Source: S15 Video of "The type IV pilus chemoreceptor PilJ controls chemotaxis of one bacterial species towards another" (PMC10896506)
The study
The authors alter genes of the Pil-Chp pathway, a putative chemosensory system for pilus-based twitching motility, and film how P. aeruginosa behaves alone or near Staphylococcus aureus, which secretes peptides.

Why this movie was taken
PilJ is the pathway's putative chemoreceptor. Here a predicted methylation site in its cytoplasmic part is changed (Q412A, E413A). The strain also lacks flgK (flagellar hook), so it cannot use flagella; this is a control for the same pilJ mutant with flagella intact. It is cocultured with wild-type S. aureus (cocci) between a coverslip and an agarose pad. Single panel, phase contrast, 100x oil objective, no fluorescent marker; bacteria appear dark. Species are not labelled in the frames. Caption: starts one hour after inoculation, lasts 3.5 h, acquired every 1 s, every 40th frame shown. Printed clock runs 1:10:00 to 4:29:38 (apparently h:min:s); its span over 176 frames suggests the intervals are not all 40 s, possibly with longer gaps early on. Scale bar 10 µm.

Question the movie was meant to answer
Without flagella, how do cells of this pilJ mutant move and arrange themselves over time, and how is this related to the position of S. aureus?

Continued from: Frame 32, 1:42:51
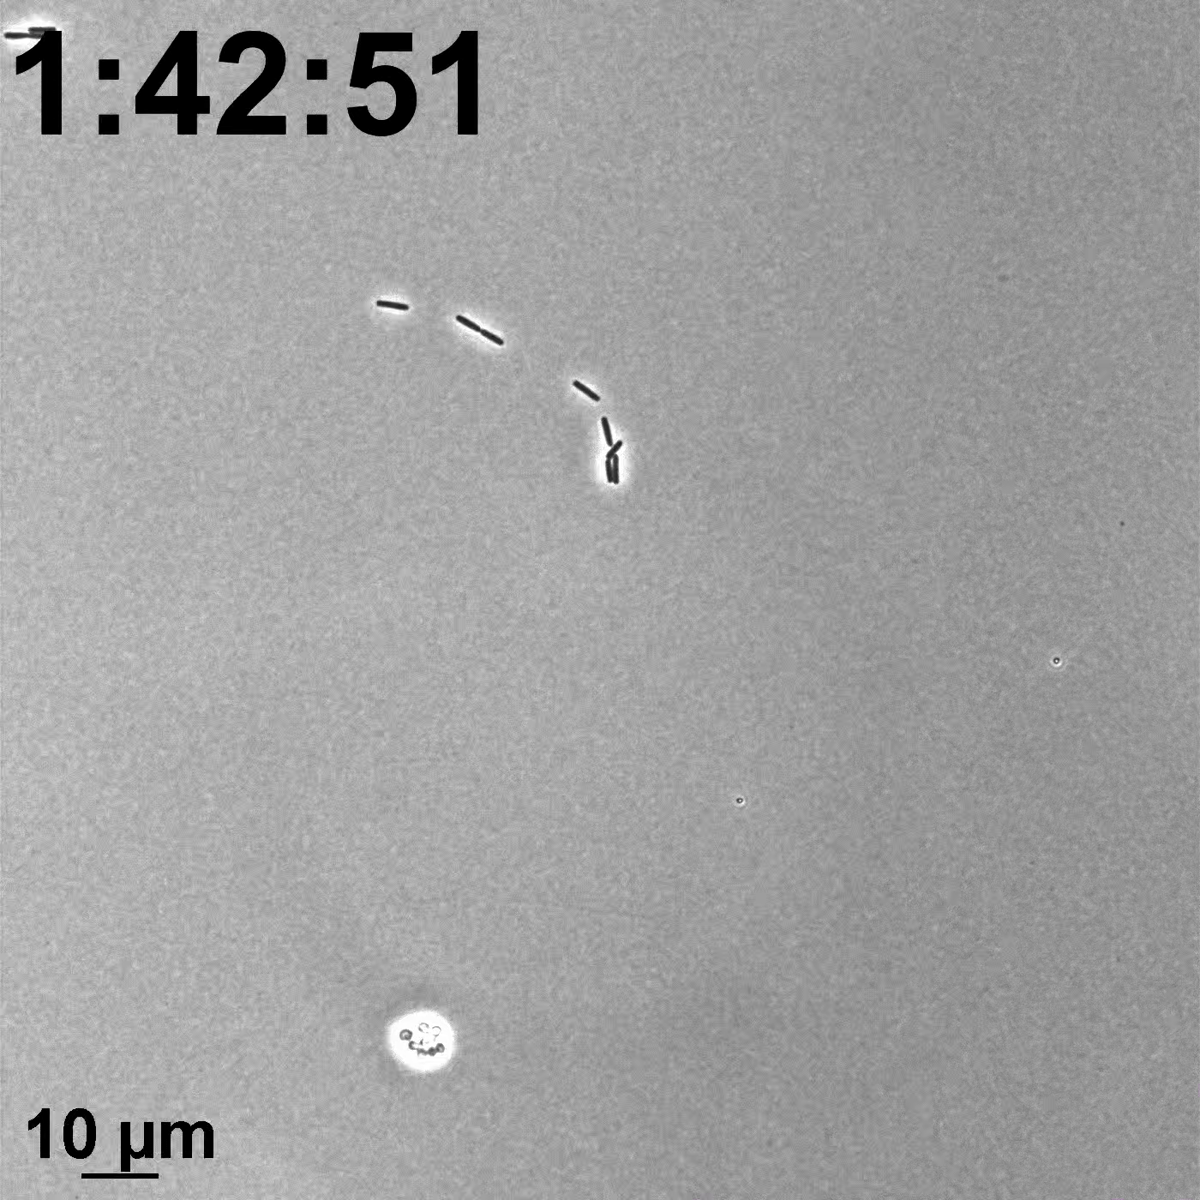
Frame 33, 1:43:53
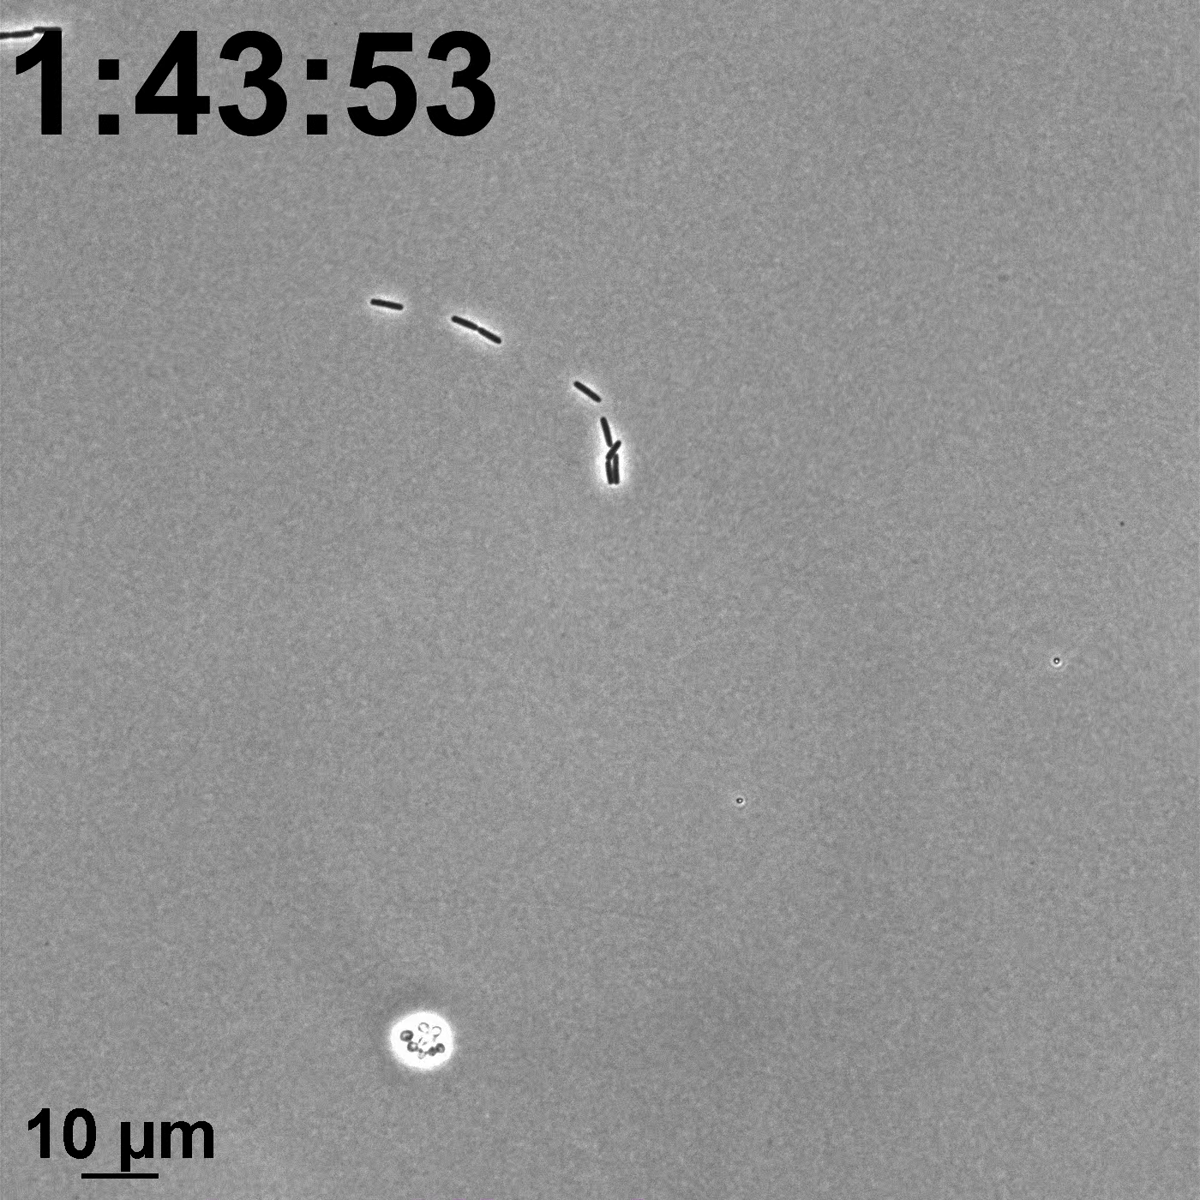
The dividing *P. aeruginosa* cell now bends at its septum as its leading daughter appears to pull. That daughter's free pole advances about 0.7 µm and swings roughly 8°, while the far pole of its sister moves only about 0.2 µm, so the kink returns at midcell. The straightening in the last interval was therefore temporary. The constriction probably acts as a hinge, with pili at the leading pole providing the pull and the sister acting as drag. Elongation adds perhaps 0.3 µm but cannot explain the turn.

The short leading rod creeps on in the same direction by about 0.8 µm, a little faster than before and still far below typical twitching speed. This fits repeated short retractions without a reversal. Both movers still travel across the direction of *S. aureus*, over 90 µm away, so no bias appears.

The stalled sister and the lower group barely change, and the edge pair slides out further. The cocci show no clear division; their altered contrast looks like focus.

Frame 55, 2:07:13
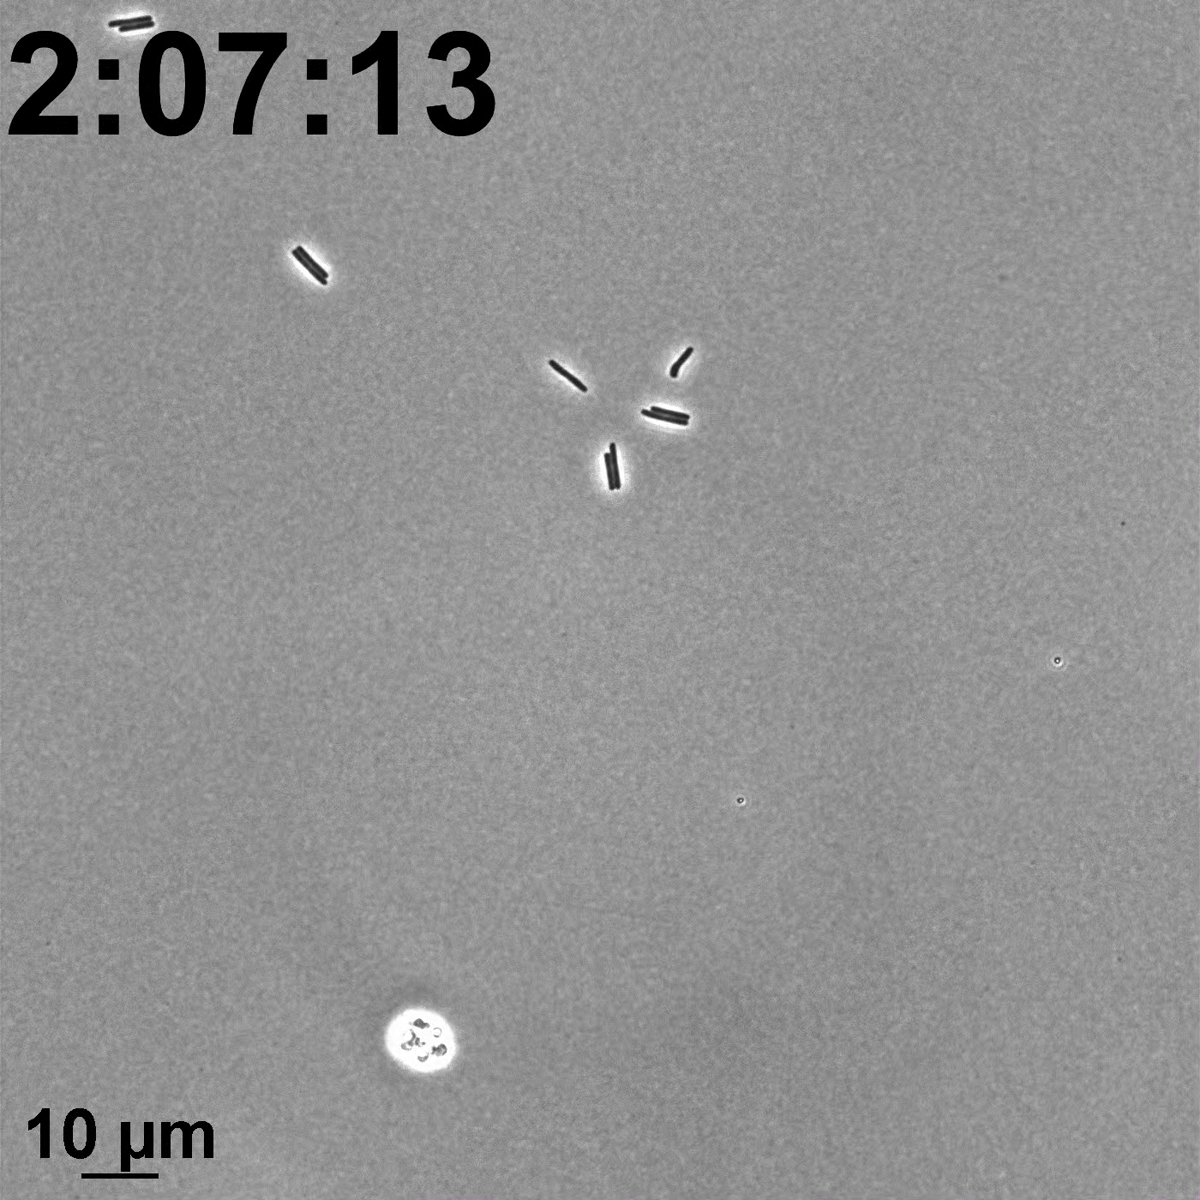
The *P. aeruginosa* daughters complete separation and pull apart, and each most likely ends beside an existing rod. By 1:48:01 one appears to have joined the leader and the other the formerly stalled sister, travelling roughly 12–14 µm in opposite directions in four minutes. That is far beyond growth and best explained by pili pulling from opposite poles, so the trailing daughter was not merely drag for long.

Near the lower group, rods regroup until 1:55:21: one moves out alone, another separates from the contacts, and two pairs remain, though identities are uncertain after the rods touch. Contact therefore holds cells without trapping them permanently; adhesion or deposited matrix may favour side-by-side pairing. Thereafter the rods mainly elongate, while the leader's pair creeps and turns, gaining about 10 µm by the end.

That pair moves away from *S. aureus*, and the nearest rods remain about 80 µm off, so again no bias appears. The colony widens slightly, consistent with slow growth, but individual divisions are unclear. The edge pair is now fully in view, side by side.

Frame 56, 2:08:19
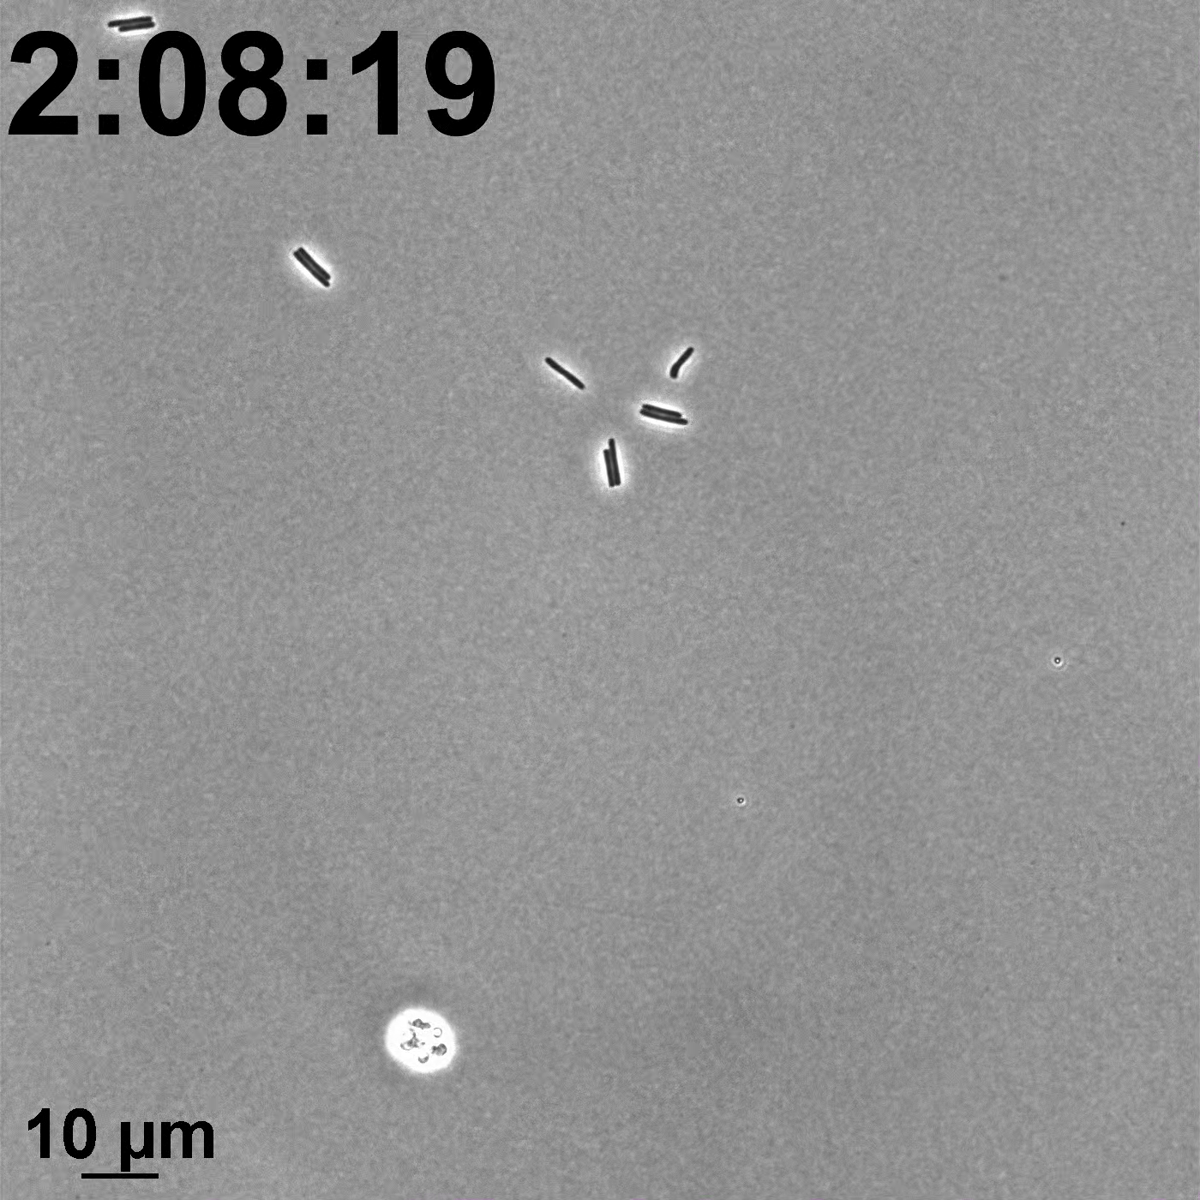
The *P. aeruginosa* rods keep making short, weak moves along their own long axes, probably by brief pilus retractions rather than sustained pulling. In 66 s, the lone rod nearest the central group slides about 0.6 µm, while the two central pairs shift roughly 0.4–0.5 µm. The bent rod barely moves. Directions differ between groups and the cocci stay put, which rules out stage drift, and such whole-cell shifts in a minute exceed what elongation alone would produce.

The far pair creeps about 0.4 µm back toward the others, against its earlier outward progress. Both partners move together, so a pull from the opposite poles or one rod dragging its neighbour could explain it; a lasting reversal is not yet shown. In one central pair the rods also slip slightly past each other, so side contact does not lock them together.

The pair closest to *S. aureus* shifts away and remains about 80 µm off, so no bias toward it appears. The cocci show no clear division; their altered contrast probably reflects focus.

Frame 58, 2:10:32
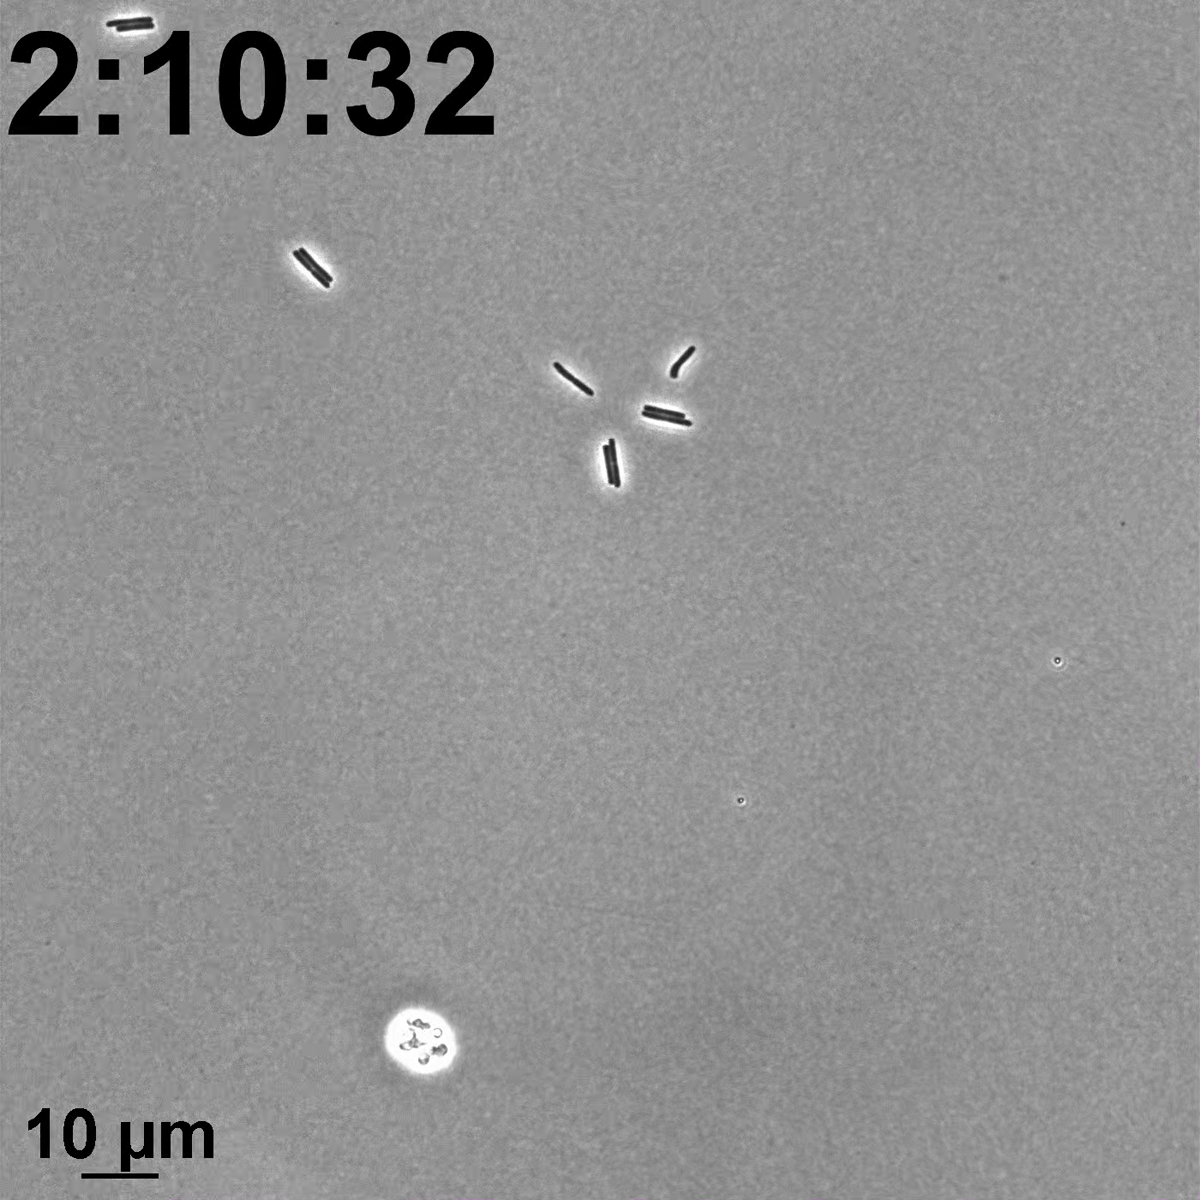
The *P. aeruginosa* rods pull back and forth more than they travel. In the central pair beside the bent rod, one partner slides about 1 µm outward along the other by 2:09:26, then slips back by 2:10:32, leaving the pair almost where it began. The pair nearest *S. aureus* makes a similar, slightly smaller transient slip. Such reversal within a minute cannot be growth. Alternating pilus pulls from opposite poles could produce it, with side contact guiding the rods and perhaps adding elastic recoil.

The lone rod advances about 1.3 µm along its axis toward the central group, split roughly evenly between the two minutes. This reverses its step of the previous interval, which went the other way along the same axis, so even a rod without a partner switches direction within a minute or so. Its two poles probably take turns pulling, rather than one pole dominating. The far pair nearly stalls, giving no support for a lasting reversal.

The lone rod travels mostly across the direction of *S. aureus*, and the nearest pair remains about 80 µm away, so no bias appears. The cocci show no clear division.

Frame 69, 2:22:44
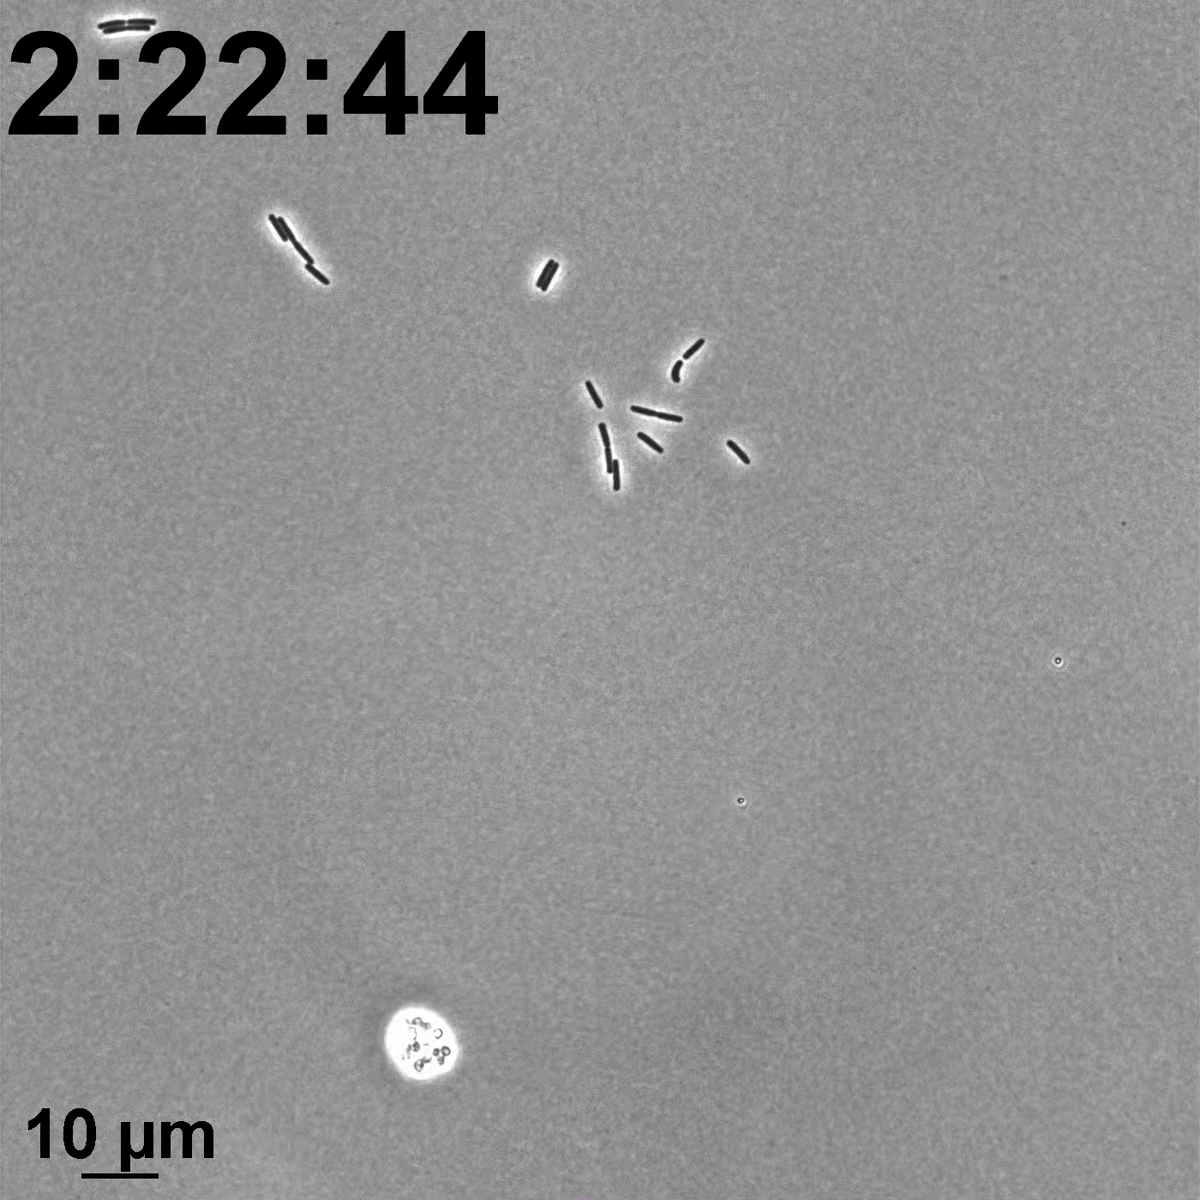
A second round of *P. aeruginosa* division releases short daughters, and movement surges as they separate. Until about 2:16 the rods mainly elongate and constrict. By 2:18:17 one partner of the central pair has divided and its two daughters lie about 12 µm apart, a gap opened in little over two minutes and too fast for growth; the outer one has gone about 8 µm from its start by 2:22:44. Division also splits the bent rod, at least one far-pair partner and one partner in the pair nearest *S. aureus*. Such near-synchrony, about 35 minutes after the last round, fits recent common ancestry.

The lone rod's daughters first come apart, with a clear gap of about 1.5 µm at 2:17:10, then meet end to end again a minute later. By 2:19:23 two rods of the same size, most likely these sisters, lie side by side and travel together, ending about 14 µm from the rod's starting site. Separation therefore does not end sister contact: pole reversals probably bring sisters back together, and adhesion could then hold them in parallel. Loss of the septal link probably turns internal tension into travel.

That pair moves away from *S. aureus*, and a daughter from the nearest pair also slides outward, so no attraction appears. The cocci colony widens slightly, with more distinct cells at its edge, consistent with slow growth.

